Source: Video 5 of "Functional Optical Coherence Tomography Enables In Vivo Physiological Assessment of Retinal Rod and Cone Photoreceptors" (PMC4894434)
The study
The authors image the retina of living, anaesthetised adult northern leopard frogs (Rana pipiens) with a custom near-infrared OCT system, deliver a visible (532 nm) light stimulus, and map stimulus-related changes in reflected light, called intrinsic optical signals (IOSs).

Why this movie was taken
It is the dark-condition half of a comparison between two background light conditions; the other movie uses a light background. No dye or label is used. It is a single-panel map of IOSs over a cross-section (B-scan) through the retinal depth, lateral position running horizontally and depth vertically. Colour shows change in light intensity, not tissue structure; no colour key is given, but green probably means little change, and warm and cool colours probably mean increase and decrease. The related figure averages 10 raw frames per image (100 ms interval); the movie probably does the same. No clock, scale bar or layer labels are visible. Stimulus duration and the stimulus frame are not stated for this movie.

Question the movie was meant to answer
In the dark condition, where in the retinal cross-section do optical signals appear, if anywhere, and how do they change over time?

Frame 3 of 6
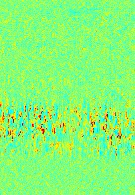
The frog retina detects light in its outermost neural layer, where rods and cones hold visual pigment in stacked-membrane outer segments next to the pigment epithelium. In darkness, open cGMP-gated channels carry a steady inward current and the photoreceptors release glutamate. A photon activates rhodopsin, then transducin and phosphodiesterase; cGMP falls, the channels close, and the cell hyperpolarises, signalling to bipolar and then ganglion cells nearer the vitreous. A dark background spares the rods from steady-light desensitisation, so rods and cones should both be able to respond to the 532 nm flash.

The photoreceptor band has just switched on. In the first two images it was nearly as quiet as the vitreous; now its signal is about four times larger, with patches of increase and decrease intermingled. The light-background movie and two flash movies from the same study also switch on at their third image, so the flash probably came just before, although no stimulus is marked. The inner retina stays close to baseline, which argues against a shift of the whole eye, though its weaker reflections would show a shift less clearly. Altered outer-segment shape, position or scattering would fit.

The middle of the band responds less. At the vitreal surface directly above it, a small spot fluctuates from image to image, as flowing blood would, so a surface vessel is probably shading these photoreceptors. Along the outer margin, toward the pigment epithelium, a broader patch of weak increase has also appeared.

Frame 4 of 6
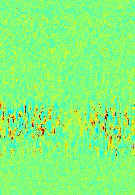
The outer retina is mostly holding the change it has just made. In both flanks of the probable photoreceptor band, nearly all of the strongest patches keep their place and sign, so they are not frame-to-frame noise; one flank holds its pattern more closely, while the other is still rearranging. Inner layers stay near baseline, giving no visible sign of a signal from bipolar or ganglion cells.

One part of the response is brief. The broad weak increase along the outer margin, near the outer-segment tips and pigment epithelium, has largely gone after a single image. This may be a fast change in scattering that recovers while the outer segments stay altered, although a momentary movement is possible.

The middle of the band has faded further, losing most of its strong patches and leaving a wider quiet gap. Its position beneath the fluctuating surface spot still favours vessel shading, and changing blood flow could alter how much signal gets through. In mouse retina, rods at the edge of a light spot swing toward its centre while those at the centre shorten (PMC9013890). Such tilting could also favour the flanks, but only if the beam were centred here, which the movie does not show.

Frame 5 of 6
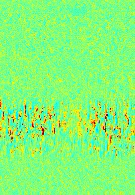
The photoreceptor band is still holding its change. In both flanks, nearly all of the strongest patches keep their place and sign, and the flank that had been rearranging now matches its previous pattern closely, so the outer retina has probably settled into a lasting altered state. Slowly reversing outer-segment tilt, shortening or swelling would fit. Continuing eye drift fits less well, because it should keep reshuffling such fine patches, but a single earlier shift that was never undone could leave the same pattern.

In the inner part of the gap, weak increases have strengthened and a few stronger patches have appeared along its edge nearest one flank. These photoreceptors are therefore not simply recovering, but variable light passing the probable vessel above could produce this small change. The outer part of the gap stays weak, so the brief increase seen there at onset has not returned.

The inner layers remain near baseline, so any bipolar or ganglion cell activity is not producing a detectable optical change here.

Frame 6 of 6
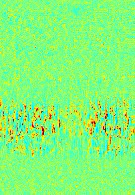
The photoreceptor band ends the movie still altered, with no clear return toward baseline in its flanks. Nearly all of the strongest patches there keep their place and sign again. A few weaken or break up, including one long increase near the inner edge of one flank, while others strengthen where the opposite flank borders the gap. The outer segments are therefore probably holding a changed position or shape with small local adjustments. In Xenopus rods, outer segments shortened by a bright flash take about 10 s to return (PMC7384764), so a lasting change is plausible, but an uncorrected shift of the eye would also persist.

In the inner part of the gap, the broad weak increases have mostly broken up, so they were probably a passing fluctuation. The outer part of the gap is now nearly back to its level before onset, making this the one place where the response clearly recovers within the movie.

The inner retina stays near baseline. In darkness, then, the detectable neural signal is confined to the probable photoreceptor layer. The light-background movie shows signals in the same layer too, so location alone does not assign this response to rods.

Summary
Frog rods and cones absorb light in their outer segments, where phototransduction lowers cGMP, closes channels and reduces glutamate release onto bipolar cells, which signal to ganglion cells. Fast optical changes in outer segments probably arise early in this cascade: in retina bathed in low sodium the electrical a-wave is lost but rod movement persists (PMC9013890).

The retina is quiet in frames 1 and 2. In frame 3 one deep band, probably the photoreceptor layer, switches on, its signal rising about fourfold, with increases and decreases intermingled. By frame 4 its middle has faded and a broad weak increase along its outer margin has mostly gone, while both flanks keep their strongest patches. From frame 4 to 6 the flanks hold a stable pattern with small adjustments. If each image averages ten raw frames at 100 ms, frames 3 to 6 span about 3 s. The outer segments are probably holding a changed position or shape, though an uncorrected eye shift could also persist. The inner retina stays near baseline.

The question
The movie answers most of this. Dark-condition signals are confined to the probable photoreceptor band; bipolar and ganglion cell layers give no detectable change. The signals begin between frames 2 and 3 and persist in the flanks through frame 6; only the outer part of the gap clearly recovers. The light-background movie and two flash movies from the study start at the same image, so a light-evoked origin is likely, but no stimulus is marked and there is no no-flash control. A movement triggered by the flash also remains possible. The movie cannot separate rods from cones, and the light-background movie shows signals in the same layer.

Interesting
First, the quiet middle of the band lies beneath a small fluctuating spot at the vitreal surface, probably a blood vessel. The light-background movie shows the same match, with two spots above two gaps. Vessels shade deeper layers in OCT (PMC8785979), so the gap probably reflects shading rather than unresponsive rods. Confidence is moderate, because neither the vessel nor the beam position is marked. A structural scan or flow map of the same section would test it; moving the beam should leave the gap in place.

Second, the outer margin brightens broadly at onset and then fades within one or two images, while the flanks stay altered. A fast, reversible scattering change near the outer-segment tips or pigment epithelium could precede or overlap a slower one. Confidence is low, because it is one small region in one recording. Repeating the flash with faster frames would show whether it recurs.

Third, intermingled increases and decreases could mean that outer segments shift or change length, but the pattern does not single this out. The patches are elongated along depth, yet the faint texture of this band was elongated before onset too, and opposite signs are not paired side by side more than in that texture. Confidence in tilt is low; imaging isolated retina face-on, without eye motion, would show any shift directly.

